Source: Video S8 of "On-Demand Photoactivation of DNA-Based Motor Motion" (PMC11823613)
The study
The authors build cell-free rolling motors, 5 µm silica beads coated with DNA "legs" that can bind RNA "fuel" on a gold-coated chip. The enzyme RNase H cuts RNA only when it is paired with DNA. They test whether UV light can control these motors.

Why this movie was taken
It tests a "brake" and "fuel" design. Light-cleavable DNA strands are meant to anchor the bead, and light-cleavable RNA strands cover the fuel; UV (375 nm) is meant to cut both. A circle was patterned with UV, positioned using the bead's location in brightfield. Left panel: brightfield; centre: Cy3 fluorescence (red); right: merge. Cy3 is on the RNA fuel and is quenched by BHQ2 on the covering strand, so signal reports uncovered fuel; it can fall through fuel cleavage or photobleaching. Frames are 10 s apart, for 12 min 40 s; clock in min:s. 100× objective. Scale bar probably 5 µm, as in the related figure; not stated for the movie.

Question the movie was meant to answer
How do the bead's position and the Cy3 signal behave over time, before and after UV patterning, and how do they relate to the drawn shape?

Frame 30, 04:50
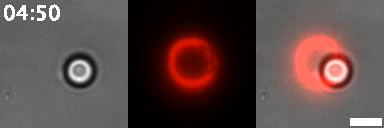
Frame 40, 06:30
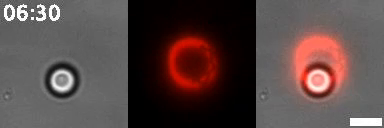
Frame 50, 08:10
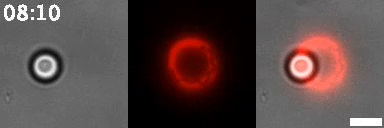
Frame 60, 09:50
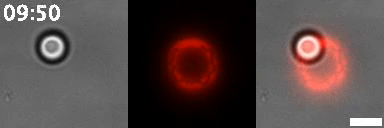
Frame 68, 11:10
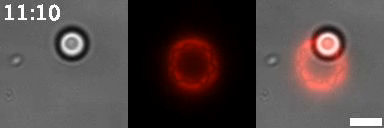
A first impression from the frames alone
Nearly straight runs carry the bead to the outer edge, where it turns sharply inward. Frames: the bead swings outward by about 07:20 and turns. It then runs almost straight for about 2 µm (if the bar is 5 µm) from 08:30 to 09:20 while the ring curves away, reaches the outer side, turns sharply and returns to mid-track by 09:50 to 10:00. Speed changes little through the turn. Inference: the motor is not following the curve smoothly. It behaves as a persistent walker redirected at a fuel boundary, probably because outer legs find only covered RNA while inner legs still bind. That would be steering by unequal leg engagement across the contact patch.

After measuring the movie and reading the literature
Rolling DNA bead turns back at fuel margins
One DNA-coated bead rolling round a ring of RNA fuel zigzags at steady speed and tends to turn back whenever it strays to either side, and in one other movie beads approaching the edge of a large fuel square went clearly past it in only 1 of 36 cases, against 42 of 118 at imaginary lines inside.

The test that would show steering came out against it: simulated walkers with no steering, whose off-track steps simply fail, reproduce the turn correlation. What remains is redirection by the fuel pattern, with its mechanism untested.

The bead is a rolling motor: DNA legs pair with RNA fuel, RNase H destroys the paired RNA, and the bead moves to fresh fuel. The reader saw it run straight to the outer side of the ring, turn sharply inward and return to mid-track.

The sequence is real, with corrections for a 0.3 µm channel offset and slight drift. At 07:20 the bead is 0.5 µm outside the midline and turns inward 84°. It covers 2.0 µm nearly straight from 08:30 to 09:20, reaches 0.42 µm outside, turns inward 65° and 33°, then crosses to the inner half. Speed is steady. Neither event is special: the run ranks fifth of 55 windows, and about a fifth of turns are as sharp.

Over this bead's lap, the further out it is, the more it turns inward (rho 0.52, 55 turns), and on the inner side it turns outward. Turn size, however, hardly depends on offset (p=0.10). One bead on the square track gives rho 0.74 over 31 turns.

Any path that stays on a ring must look somewhat like this, so a fairer control is needed. In the large fuel square of si_004, a design without the brake, beads went more than 3 px past the real edge in 1 of 36 approaches, against 42 of 118 at imaginary lines inside; without collisions, 0 of 19 and 23 of 65. Against this, a 5 px threshold without collisions weakens the contrast (0 of 19 against 14 of 65, p=0.03), approaches are not independent, and beads lost at the edge are not counted. The supplement itself describes motors that leave the surface at a 30%/100% fuel edge.

The blind walkers spread somewhat too wide; a soft fuel-weighted walker with no edge rule fits better, but only 20 of 600 runs completed a lap. The final turn occurs where Cy3 is still about 82% of peak, not at a visible edge, though blur widens the ring.

Fig. 5f plots this zigzag path, and the text reports guidance, U-turns and less ballistic motion on wide tracks. A published model predicts that multivalent cargo at an edge moves to maximise overlap with its substrate (PMC10684343). Only the measurement is new: a case of a known kind, of modest interest.

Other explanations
1. Confinement alone, no steering (off-track steps simply fail). FOR: blind rejection walkers give rho 0.55 (95% range 0.38-0.68) and outer-third inward turn 25-29° (16-43), covering the measured 0.59 and 31°. This is the finding's own refutation test, and it came out against active steering. AGAINST: these walkers spread wider (offset SD 2.3 vs 1.67 px, at or just below their lower limit). A soft fuel-weighted walker with no edge rule fits better (SD 1.70, rho 0.60, median turn 29°), but only 20 of 600 runs completed a lap and its width was set by hand. Likelihood that nothing beyond this is needed: 65%.
2. Ordinary random turning at any offset. FOR: turn size hardly depends on offset (p=0.10). AGAINST: turn direction does (rho 0.52), and the unlimited walker gives about 0. 3%.
3. Channel offset or drift. FOR: a 0.3 µm offset exists. AGAINST: the correlation survives correction. 5%.
4. Tracking noise. AGAINST: 0.2 px jitter against 2.84 px steps (inference by arithmetic). 2%.
5. Avoidance of its own depleted trail. FOR: fuel is depleted along the path. AGAINST: on a first lap the trail lies behind, which biases forward motion, not the side of turns (inference). Simulation failed as a test (1 and 4 of 600 laps). Sufficient alone: 5%.

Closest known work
PMC10684343 (opened in passages), nearest: model of multivalent cargo; at a substrate edge it gains an effective velocity that tries to maximise overlap, and it drifts up binding-rate gradients. Differs: theory, applied mainly to microtubule tips, no burnt-bridge roller on a printed ring. What is left as new is only the measurement: turn direction against offset for one bead on a ring and one on a square, and the edge count in si_004.
PMC11823613 (source, opened in passages): same movie and path; no edge-turn statistics found.
PMC10891099 (opened in passages): protein burnt-bridge 'Lawnmower' follows 2.2 µm tracks, but resist walls and gravity hold it in the channel.
PMC9228586 (search result only): polyvalent burnt-bridge efficiency model; not opened.
Searches 27, 31, 33, 37 and 40 gave nothing closer; the original rolling-motor papers did not appear, so earlier edge observations are not excluded.

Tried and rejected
A first centroid tracker was replaced by a radial-symmetry tracker. Raw offsets were replaced by offsets corrected for channel shift and drift. A first simulation returned no output and was rewritten; own-trail simulations gave too few laps. The first edge test used a fixed square (1/26 real approaches more than 5 px beyond, 33-53% at virtual lines) and was repeated with moving edges and without collisions. In S9 some frames are mistracked where the clock covers the bead and parts of the ring image are saturated; steps above 3.9 px, below 1 px and corners were dropped. Absolute scale in si_004 was not fixed, so values stay in pixels. Not run, no calls left: per-track statistics in si_004, counting of beads lost at the edge, varying track width.

